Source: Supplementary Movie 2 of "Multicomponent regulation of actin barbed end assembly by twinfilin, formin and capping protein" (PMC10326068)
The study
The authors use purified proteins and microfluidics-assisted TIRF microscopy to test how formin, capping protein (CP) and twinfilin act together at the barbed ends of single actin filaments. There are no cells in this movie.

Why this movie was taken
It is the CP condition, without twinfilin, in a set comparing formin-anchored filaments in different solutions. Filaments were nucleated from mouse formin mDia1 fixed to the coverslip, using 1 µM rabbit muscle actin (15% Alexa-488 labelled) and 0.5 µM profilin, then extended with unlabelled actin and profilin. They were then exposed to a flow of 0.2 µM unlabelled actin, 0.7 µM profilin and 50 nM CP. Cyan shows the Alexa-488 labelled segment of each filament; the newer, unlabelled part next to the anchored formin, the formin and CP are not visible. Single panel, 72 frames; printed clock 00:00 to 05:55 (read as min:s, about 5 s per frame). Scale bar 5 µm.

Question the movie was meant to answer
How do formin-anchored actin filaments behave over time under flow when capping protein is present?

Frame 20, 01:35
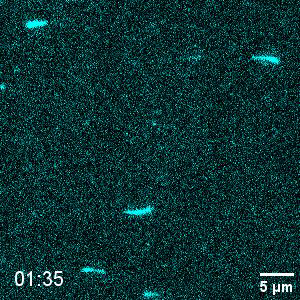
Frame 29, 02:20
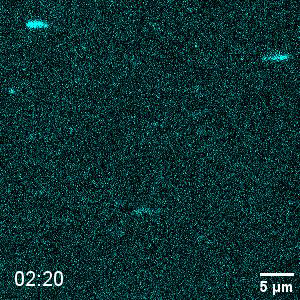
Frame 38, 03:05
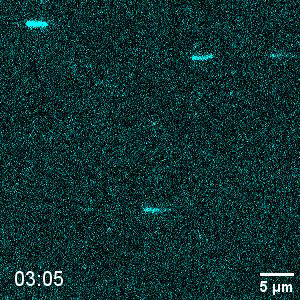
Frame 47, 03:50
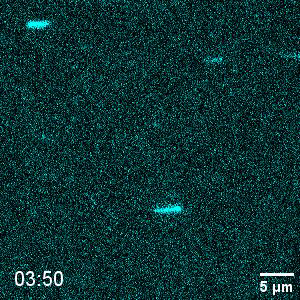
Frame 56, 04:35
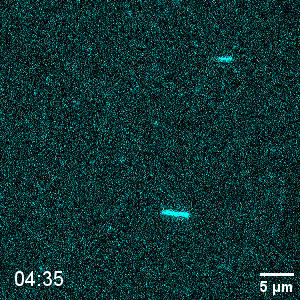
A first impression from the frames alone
A fixed labelled speck stays on the glass where the longest filament was held, for minutes after that filament is lost. Seen: when the longest segment vanishes at 01:35, a faint point remains inside its old footprint, about 1 µm downstream of its former upstream end. A point at essentially the same place reappears in many later frames (about 02:00, 02:40-03:20, 04:00, 04:35-04:40, 05:10). The notes mention it once and do not follow it. It does not travel with flow, so it is not the tip of a growing formin-held filament. Inference: it may be a stuck labelled fragment or an adhesion spot. If so, this filament was pinned along its labelled part, and its loss was breakage or unsticking, not CP displacing formin. That would remove one of the six losses from the CP count. The speck may instead be an older contaminant hidden under the filament.

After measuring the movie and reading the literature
Bright speck was there before the filament left
A bright dot on the glass where one actin filament washed away is real, but its light was already there at least a minute earlier, beside the filament, and fainter stuck dots are scattered across the field, so it does not show that the filament broke or came unstuck.

The decisive test, frames from before this filament formed, is not available, and the first seven frames are too noisy to replace it. What follows is about one speck under one filament.

The dot is real. After the longest labelled segment disappears at 01:35, a compact spot stays in its footprint to the end, above 3 SD in 47 of 53 frames. It has no motion of its own: its small creep equals that of ten other specks.

It was probably not left by the filament. In frames 8-19, while the filament was still held, its lower flank was already brighter at that column, by 46 +- 9 grey levels, and at none of eight other tested columns. An injected spot gives a similar signal. The top-left filament reached this in 0 of 96 overlapping windows. The signal is uneven, clear in 9 of 12 frames. The filament axis was off the speck by more than 1 px in 12 of 12 frames. Sixty-five other fixed specks lie outside the filament tracks, and both comparable movies have them. No comparable spot remains at 4 of 4 other loss sites. The reader's refutation, equal specks at random places, is met only in part: this one is the brightest in its field, and no random footprint out of 5000 matched it, though Movie 3 has 58 spots above a similar grey level. Stuck labelled material hidden by glare remains the simplest reading.

Nor does it look like the pin. Wobble grows steadily from the upstream end, as in the other arrested filament, which has no speck. But temporary holding does happen here: the segment at row 267 stayed still to frame 9, then jumped about 5 um in one frame and went on advancing. A loose side tether is therefore not excluded.

The reader's doubt about the CP count has firmer support elsewhere. When labelled actin left the flow, 5 of 7 segments moved downstream and 2 of 7, this one and the top-left, did not. The authors describe that flow as their check that a filament is 'not stuck on the surface via its pointed end'. The timing of CP is inferred from the slowing of the others. The cause of the arrest is untested, as is whether these two were counted; Methods say all filaments were included. Two filaments cannot challenge the large rate change in Fig. 1i.

Stalled or sticking filaments are ordinary here; an earlier formin study excluded them (PMC5969902), and the paper's own kymographs show fixed specks.

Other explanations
1. Remnant torn from the filament at loss (about 7%). For: inside the footprint, brightest speck in the field. Against: spot light already present before the loss, off-axis in 12 of 12 frames, 0 of 4 other loss sites keep one.
2. Earlier surface patch that held the filament's side (about 12%). For: the filament is arrested; the spot predates the loss; holding does occur in this movie, since the segment at row 267 stays put to frame 9, jumps about 34 px (5 um) in one frame and then advances slowly. Against: sideways wobble grows from the upstream end with no node at x=155, the top-left filament is arrested with no speck, and no released segment reappears downstream in frames 20-26. A flexible tether is not excluded.
3. Noise or display artefact: below 1% (28 SD, 53 frames, no negative peaks).
4. Tip of a growing formin-held filament: below 1% (motion equals stage drift).
For the arrest: CP pausing is unlikely as the first cause, as neighbours are still moving fast in frames 8-11; a stalled formin, pointed-end sticking and side sticking are not separated.

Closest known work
Nearest, opened by keyword: PMC5969902, formin-anchored filaments under flow; filaments that seemed to stick or to stall were excluded from analysis. Same: stalled filaments are a recognised nuisance in this assay. Differs: no specks or CP in the passages returned.
PMC4660058, opened by keyword: anchored formin plus CP; detachment assigned to the capped end and checked by renucleation; background from non-specific adsorption of labelled formin. Differs: formin, not actin, is the adsorbed label.
PMC4660045 and PMC7109186: abstracts only.
What is left as new: nothing of biological substance, only that two of seven segments in this published movie fail the paper's own growth check.

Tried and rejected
Wobble node at the speck: none. Released segment reappearing downstream in frames 20-26: none above control rows. Remnants at four other loss sites: none beyond chance. Speck in frames 1-7: not testable. Own motion of the speck: none beyond drift. Counting subunits by brightness: not attempted, display clipped. Renucleation at the site: not testable, labelled actin does not return. Loss sites in Movies 1 and 3: not tested. The bottom segment (row 291) was tracked only roughly; its upstream end advances from about 115 to 140 between frames 7 and 16.

